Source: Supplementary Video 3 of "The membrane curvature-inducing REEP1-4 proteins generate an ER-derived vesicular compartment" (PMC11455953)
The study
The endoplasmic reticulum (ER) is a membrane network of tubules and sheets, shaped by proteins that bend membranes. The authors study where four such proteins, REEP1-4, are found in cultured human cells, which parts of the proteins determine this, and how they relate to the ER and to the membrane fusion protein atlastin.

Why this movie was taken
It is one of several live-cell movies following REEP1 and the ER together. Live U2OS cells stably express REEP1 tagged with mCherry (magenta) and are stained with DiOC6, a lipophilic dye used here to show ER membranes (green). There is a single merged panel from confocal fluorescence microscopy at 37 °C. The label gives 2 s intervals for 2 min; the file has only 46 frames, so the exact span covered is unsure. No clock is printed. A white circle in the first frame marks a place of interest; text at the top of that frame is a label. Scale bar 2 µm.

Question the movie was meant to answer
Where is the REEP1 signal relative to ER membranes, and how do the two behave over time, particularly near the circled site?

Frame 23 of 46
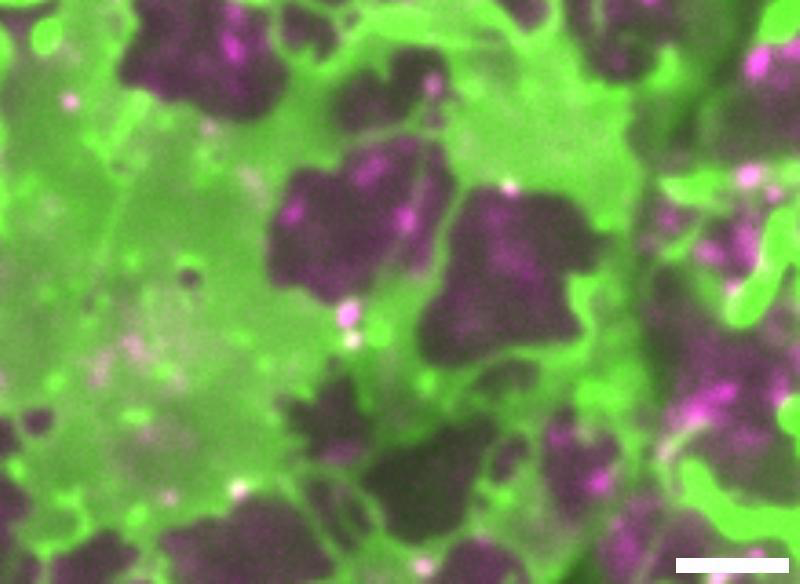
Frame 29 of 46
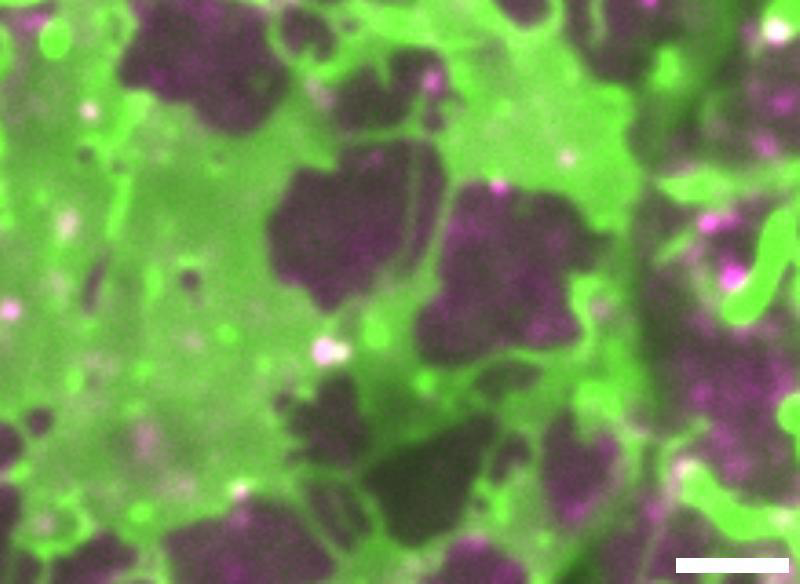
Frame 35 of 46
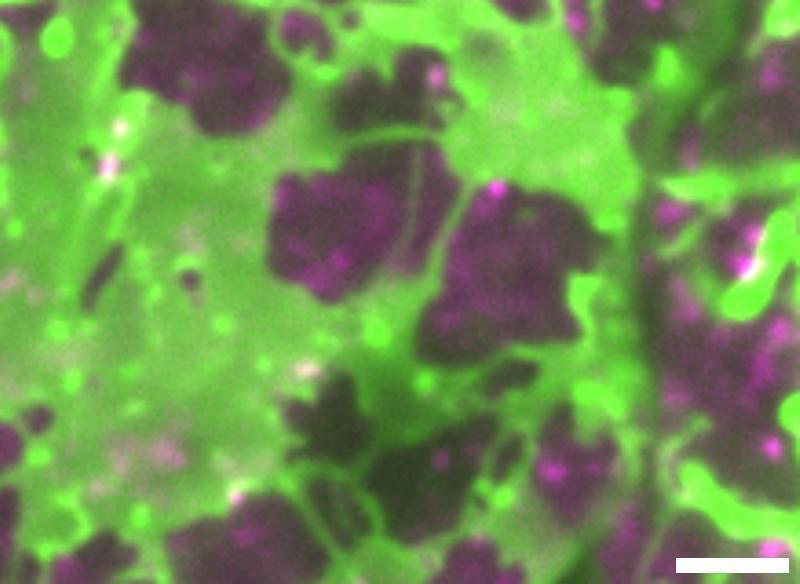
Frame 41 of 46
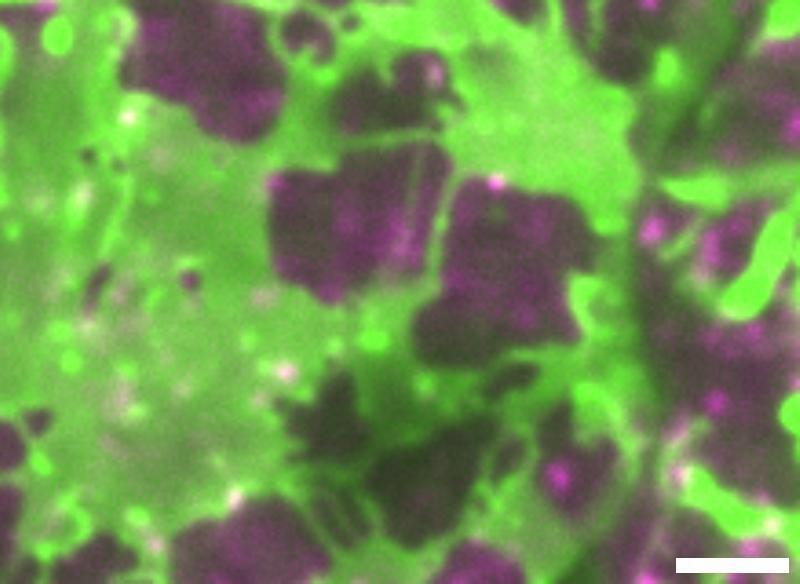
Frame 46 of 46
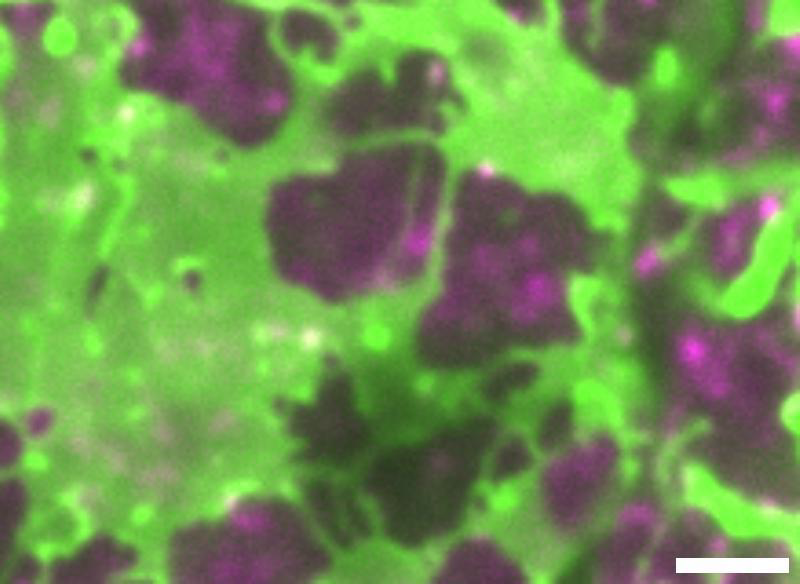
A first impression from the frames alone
Tip REEP1 punctum stays at the far ER margin after its membrane branch is lost. Seen: REEP1 leads the growing tip and stalls. By about frame 33 the branch between strand and punctum is gone and the strand smooths, yet the punctum stays almost fixed with a small DiOC6-positive patch to the last frame. Inference: the tip may hand over a REEP1 compartment to another ER edge, either as a tethered vesicle or as a cluster fused into the margin, so the tip link is separable from the cargo's final site. The background describes tip association but not what happens afterwards.

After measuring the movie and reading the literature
Growing membrane tip's tubule breaks, spot stays
In both movies where a circled REEP1 spot rides a growing ER tubule tip, the tubule behind it disappears within one frame while the spot remains near ER on the far side; it stays parked in one of the two and moves on in the other, and whether the spot is a separate vesicle or still joined to the ER is not known.

What cannot be settled comes first. With one focal plane and no luminal marker, FRAP or EM, these files cannot show whether the final REEP1 spot is a vesicle, a domain of far-side ER, or the end of a thin tubule. Tips without REEP1 were not counted, so nothing here says that REEP1 causes the break.

ER tubules grow by tip extension, and this movie was shown because a REEP1 spot rides a growing tip. The circle ends at frame 14; the event comes later. The spot stalls in the upper gap about 0.25 µm from the far sheet, joined to its strand by a short branch. The branch is stable through frame 32, falls from a contrast of 83 to 20 in one interval, and does not return. Drift is at most about 0.5 px. The junction moves back about 70 nm and brightens modestly for two frames before flattening; less than half of the lost dye signal appears there. Retraction fits this better than defocus.

The spot does not follow. It shifts about 54 nm, then creeps about 0.13 µm further away over 13 intervals. Other spots overlap it, including at frames 30 and 32 just before the break, so a swap is unlikely but possible. A DiOC6 peak, absent before the spot arrived, is present there, but it grows after the break and local background rises too. It is not bleed-through: 73 detections in gaps have median green excess -1, with a few of +14 to +22 beside strands. A faint bridge to the right-hand ER remains, so the spot is not shown to be isolated.

In Video 2 the tip spot reaches the far tubule at frame 7 and the trailing tubule is gone at frame 8 (contrast 42 to 4), with a stub left. Thus the trailing tubule is lost with the spot remaining on the far side in 2 of 2 circled tip-riding spots. Parking occurs in 1 of 2: the Video 2 spot jumps 26 px and moves on. In Video 4 the spot leaves and ER remains.

The source reports tip association and release, and models budding and fusion at tips, not this sequence. Its DiOC6 stills were viewed. Breakage and retraction of ER tubules is known from reticulon work. The observation stands; handover to another ER edge is a possible reading, not a shown one. This is a small new case of a known kind.

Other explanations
(1) Branch only out of focus, about 8%: against are junction recoil, sharp neighbours, and the stub in Video 2; no z-stack to test it. (2) Parked spot is another punctum, about 10%: visits at frames 30 and 32 fall just before the break and frame 32 is an unresolved elongated blob; for the original is the small shift (54 nm) and a spot in every frame. (3) Free vesicle that lay beside the tip, held by something other than ER, about 30%: the authors' view of most puncta; the spot is offset beyond the tubule end. Against: it advanced with the tip, and DiOC6 is present there, though green was not measured during growth. (4) Second REEP1 spot caused the break, about 5%: visits at 16 and 22 had no break (the visit at 39 came after it), n = 1. (5) DiOC6 patch is mCherry bleed-through, under 3%; scattered light from the nearby sheet explains part of it, perhaps 15%, but a dip of 114-121 separates it from the sheet. (6) Ordinary tip retraction unrelated to REEP1: not excluded, since no REEP1-free tips were counted.

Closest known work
PMC11455953 (source, opened): tip association, a released punctum, and a budding/fusion model; does not state the tip's fate in Videos 2 and 3. PMC6876568 (Espadas 2019, opened at passages) is the nearest other paper: reticulon-driven fission of elongating ER branches and retraction of disconnected branches in control and reticulon-expressing cells. Same: break and retraction of single ER tubules. Different: no REEP1 spot and, in passages read, no spot left on far-side ER. What is left as new is only the sequence of a REEP1-led tip losing its tubule while the spot remains (2 events). PMC5021524, PMC7090928, PMC10162974, PMC12786278: seen as search openings only, not opened. Six searches showed no match; titles and abstracts of open papers only.

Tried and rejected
Gaussian fits of the spot failed in many frames because of visiting spots and the bright edge; replaced by a thresholded centroid. The first Video 2 profile missed the tubule and was redone. Membrane already at the parking site: rejected, no green peak in frames 1-11. Profiles of frames 11-14 are partly crossed by the drawn circle and are not used. A second spot as trigger: weakened by visits without a break. A fully isolated vesicle: not shown, a faint bridge remains. Stationary parking as a general outcome: rejected as a claim, 1 of 2 only.

